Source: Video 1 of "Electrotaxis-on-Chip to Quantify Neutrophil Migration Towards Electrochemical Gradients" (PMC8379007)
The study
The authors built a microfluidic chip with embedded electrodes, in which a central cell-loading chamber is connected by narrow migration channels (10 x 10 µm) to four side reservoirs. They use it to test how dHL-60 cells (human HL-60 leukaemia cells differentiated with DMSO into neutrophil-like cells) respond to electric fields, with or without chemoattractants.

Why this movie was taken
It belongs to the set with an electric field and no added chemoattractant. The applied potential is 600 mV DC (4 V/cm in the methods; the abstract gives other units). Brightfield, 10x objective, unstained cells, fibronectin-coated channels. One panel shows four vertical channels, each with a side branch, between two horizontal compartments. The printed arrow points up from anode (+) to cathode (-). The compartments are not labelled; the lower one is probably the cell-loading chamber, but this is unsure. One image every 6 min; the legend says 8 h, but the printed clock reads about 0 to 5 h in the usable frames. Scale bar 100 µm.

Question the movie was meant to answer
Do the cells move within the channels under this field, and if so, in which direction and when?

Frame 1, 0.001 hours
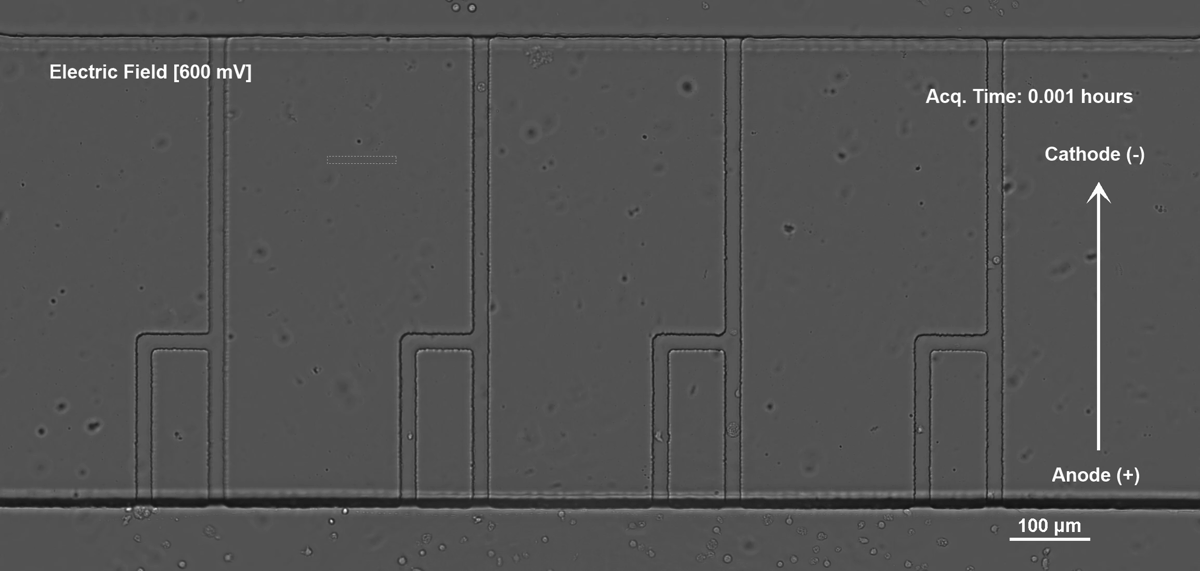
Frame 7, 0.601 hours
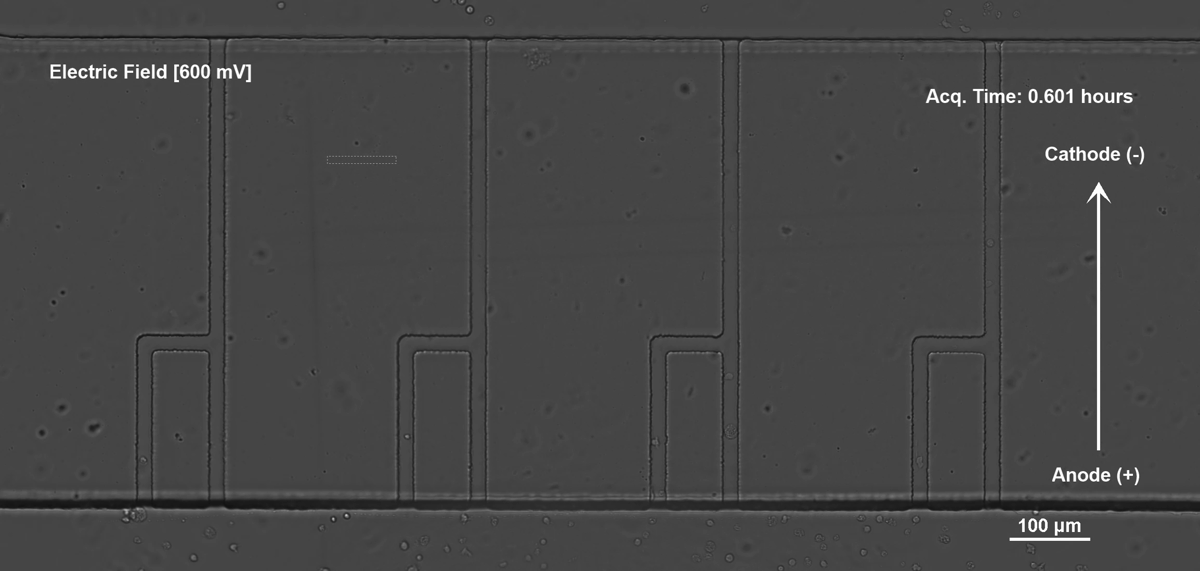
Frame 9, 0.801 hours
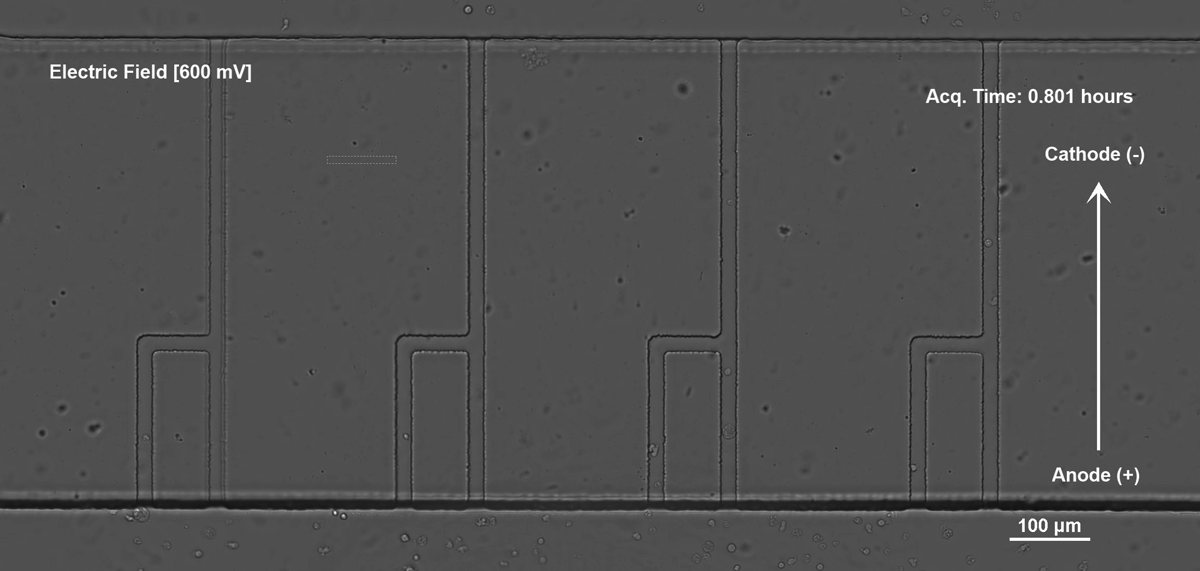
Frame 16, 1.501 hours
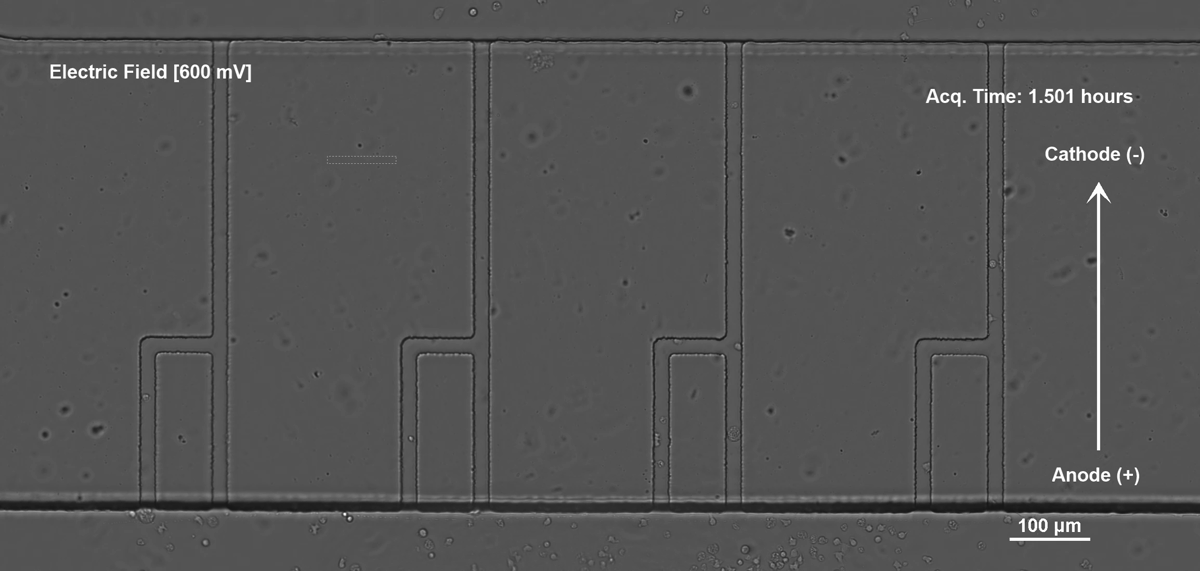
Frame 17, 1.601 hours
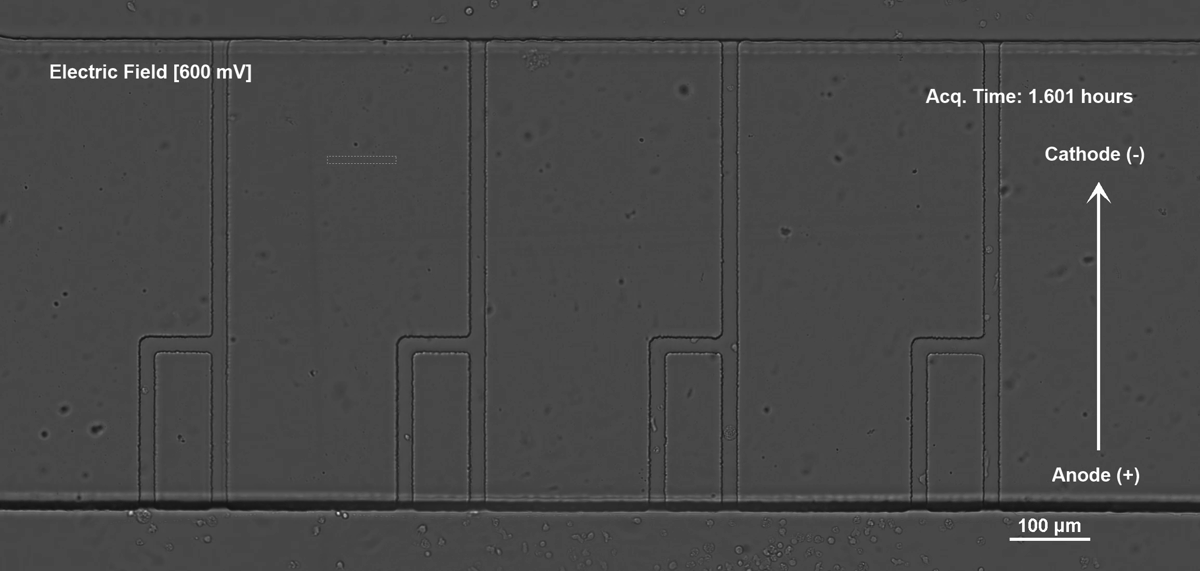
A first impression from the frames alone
Passive drift is slow and differs between parallel channels, so the effective field inside them may be far below nominal. Seen: round bodies drift cathode-ward at about 1-4 µm/min in some channels, while a round cell in the rightmost channel stays nearly still for long periods. Established: uncompensated electroosmosis at several V/cm in charged microchannels is usually micrometres per second, tens of times faster or more. At 600 mV with DC electrodes, much of the potential can drop across the electrode interfaces. Inference: the channel field may be much weaker than 4 V/cm, or electroosmosis and opposing electrophoresis may nearly cancel, or weak pressure flow may dominate. Differences between identical parallel channels favour pressure flow, local adhesion or blockage. A weak field would readily explain the mixed crawling directions.

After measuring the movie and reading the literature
Slow drift in channels does not measure field
Some round cells creep slowly towards the cathode, but the one that seems to stand still rests at two fixed spots and shifts when crawling cells reach it, and similar creeping is seen in another movie in channels that lie across the field, so this drift alone does not tell us how strong the field is.

The test that would settle this, beads or dead cells with the field on, off and reversed, is not in the material. So the cause of the drift stays open, and what follows is mainly about what is seen.

Some round bodies do creep towards the cathode. Kymographs of the eight channels show smooth tracks beside fast, reversing crawlers. Of 13 moving tracks that I chose for being smooth and cathode-ward, 12 averaged 0.4 to 1.7 µm/min and one 3.1. Of 8 inspected closely, 6 kept a round or clumped shape; 2 did not, and one of these later elongated and ran anode-ward. So not all are passive.

Two other parts of the first reading are weaker. First, in 2 of 3 comparisons, two bodies in the same stretch at the same time differed, and that pair swapped rank. Differences between channels are therefore not established, though the one fast early track leaves them possible. Second, the nearly still cell in the rightmost channel does not show still liquid. It rests at two spots. It leaves a rest three times: twice with a crawler beside it, the third time behind a blank frame with a crawler approaching. Between rests it once drifts cathode-ward at 1.1 to 1.6 µm/min with no crawler near. Local sticking explains this well, but it is one body.

Does slow drift mean a weak field? Video 3 gives a partial control. In channels lying across the field, late round bodies move towards the chamber in 27 of 34 and 13 of 17 steps (0.9 and 0.7 µm/min); the third such channel is mixed (26 of 50). One cathode channel moves outward in 22 of 30 steps; the other two could not be measured. An earlier pass with poorer detection found speeds near zero and no common motion. If those bodies are passive, no axial field is needed for such drift. Whether they are passive is untested, and a flow-continuity test at the branch was split, one track of two.

A weak field remains reasonable on other grounds: stainless needles at 600 mV, no stated electrolysis, and no current or channel potential that I could find. That is inference. Adhesion could slow bodies in a full field as well.

The paper does not discuss drift in its text, supplement document or Figures 2, 3 and 6; Figures 1, 4 and 5 I know only by legend. Pressure-driven displacement in electrotaxis chips is already known (PMC7332302). My reading is ordinary slow drift plus sticking and shoving, at about even odds, with an unproven suspicion about the field.

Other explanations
These are not all exclusive.
1. Field far below nominal (can hold together with the best guess). About 55%, by inference only. For: stainless needles, 600 mV, authors state no electrolysis, no current or probe value found, so most of the potential may fall at the electrodes; at a true 4 V/cm, 1 µm/min would mean a net mobility about 4e-11 m2/Vs, under 1% of typical. Against: wall contact can slow bodies just as much; reported counts are cathode-biased (Fig. 3).
2. Full field, electroosmosis and electrophoresis nearly cancelling. About 7%. Needs near-exact cancellation in differing bodies.
3. Full field, with bodies slowed by adhesion or rolling on fibronectin. About 18%. The resting body fits adhesion; ghost-like bodies with smooth tracks fit less well.
4. Drifters are slow live cells. About 25% for the set; likely for 2 of the 8 inspected (unit 3 lower body, M4T1).
5. Stage drift or registration. Excluded for these tracks: wall debris and the granular body at unit 3 y 430 stay put while bodies travel tens to hundreds of pixels.

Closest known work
Nearest: PMC7332302 (opened, passages). Small hydrostatic differences between inlets of an electrotaxis chip make a pressure flow that displaces cells; submerging balances it. Same kind of drift; differs in cell type, and concerns seeding, not drift during a field run. What is left as new is only this instance: slow drift and contact-moved round cells in this chip.
PMC5621068 (opened, passages): electrotaxis device review; many devices described with Ag/AgCl electrodes and agar bridges, one passage also with an ammeter.
PMC11806051 (opened, passages): dc fields in narrow channels with Ag/AgCl; no drift test in the passages shown.
PMC3608730 (opened, no matching passage).
PMC6364505 (abstract only): Dictyostelium cells carry particles; resembles the contact-moved cell.
PMC6006334 (abstract only): electroosmosis in endothelial layers.

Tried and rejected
Junction continuity test: 1 track fits, 1 does not. First Video 3 linking counted wall texture (10-20 peaks per frame where about 5 bodies are visible) and gave near-zero speeds; the higher threshold was chosen after seeing this, to match visible bodies. Between-channel correlation of Video 3 steps in a check showed no common motion overall (15 pairs, r from -0.57 to 0.63), which does not support a shared pressure fluctuation, but used the same poor detections. Template matching of the still cell failed after about frame 24; replaced by seeded local tracking. The automatic gap measure misses some contacts, so contact was also judged by eye. Video 2 anode-ward tracks (about 6-10 µm/min) are elongated crawlers. Video 4 kymographs unreadable. Frames 43, 45, 47 and 55 carry a blank patch over the channels.

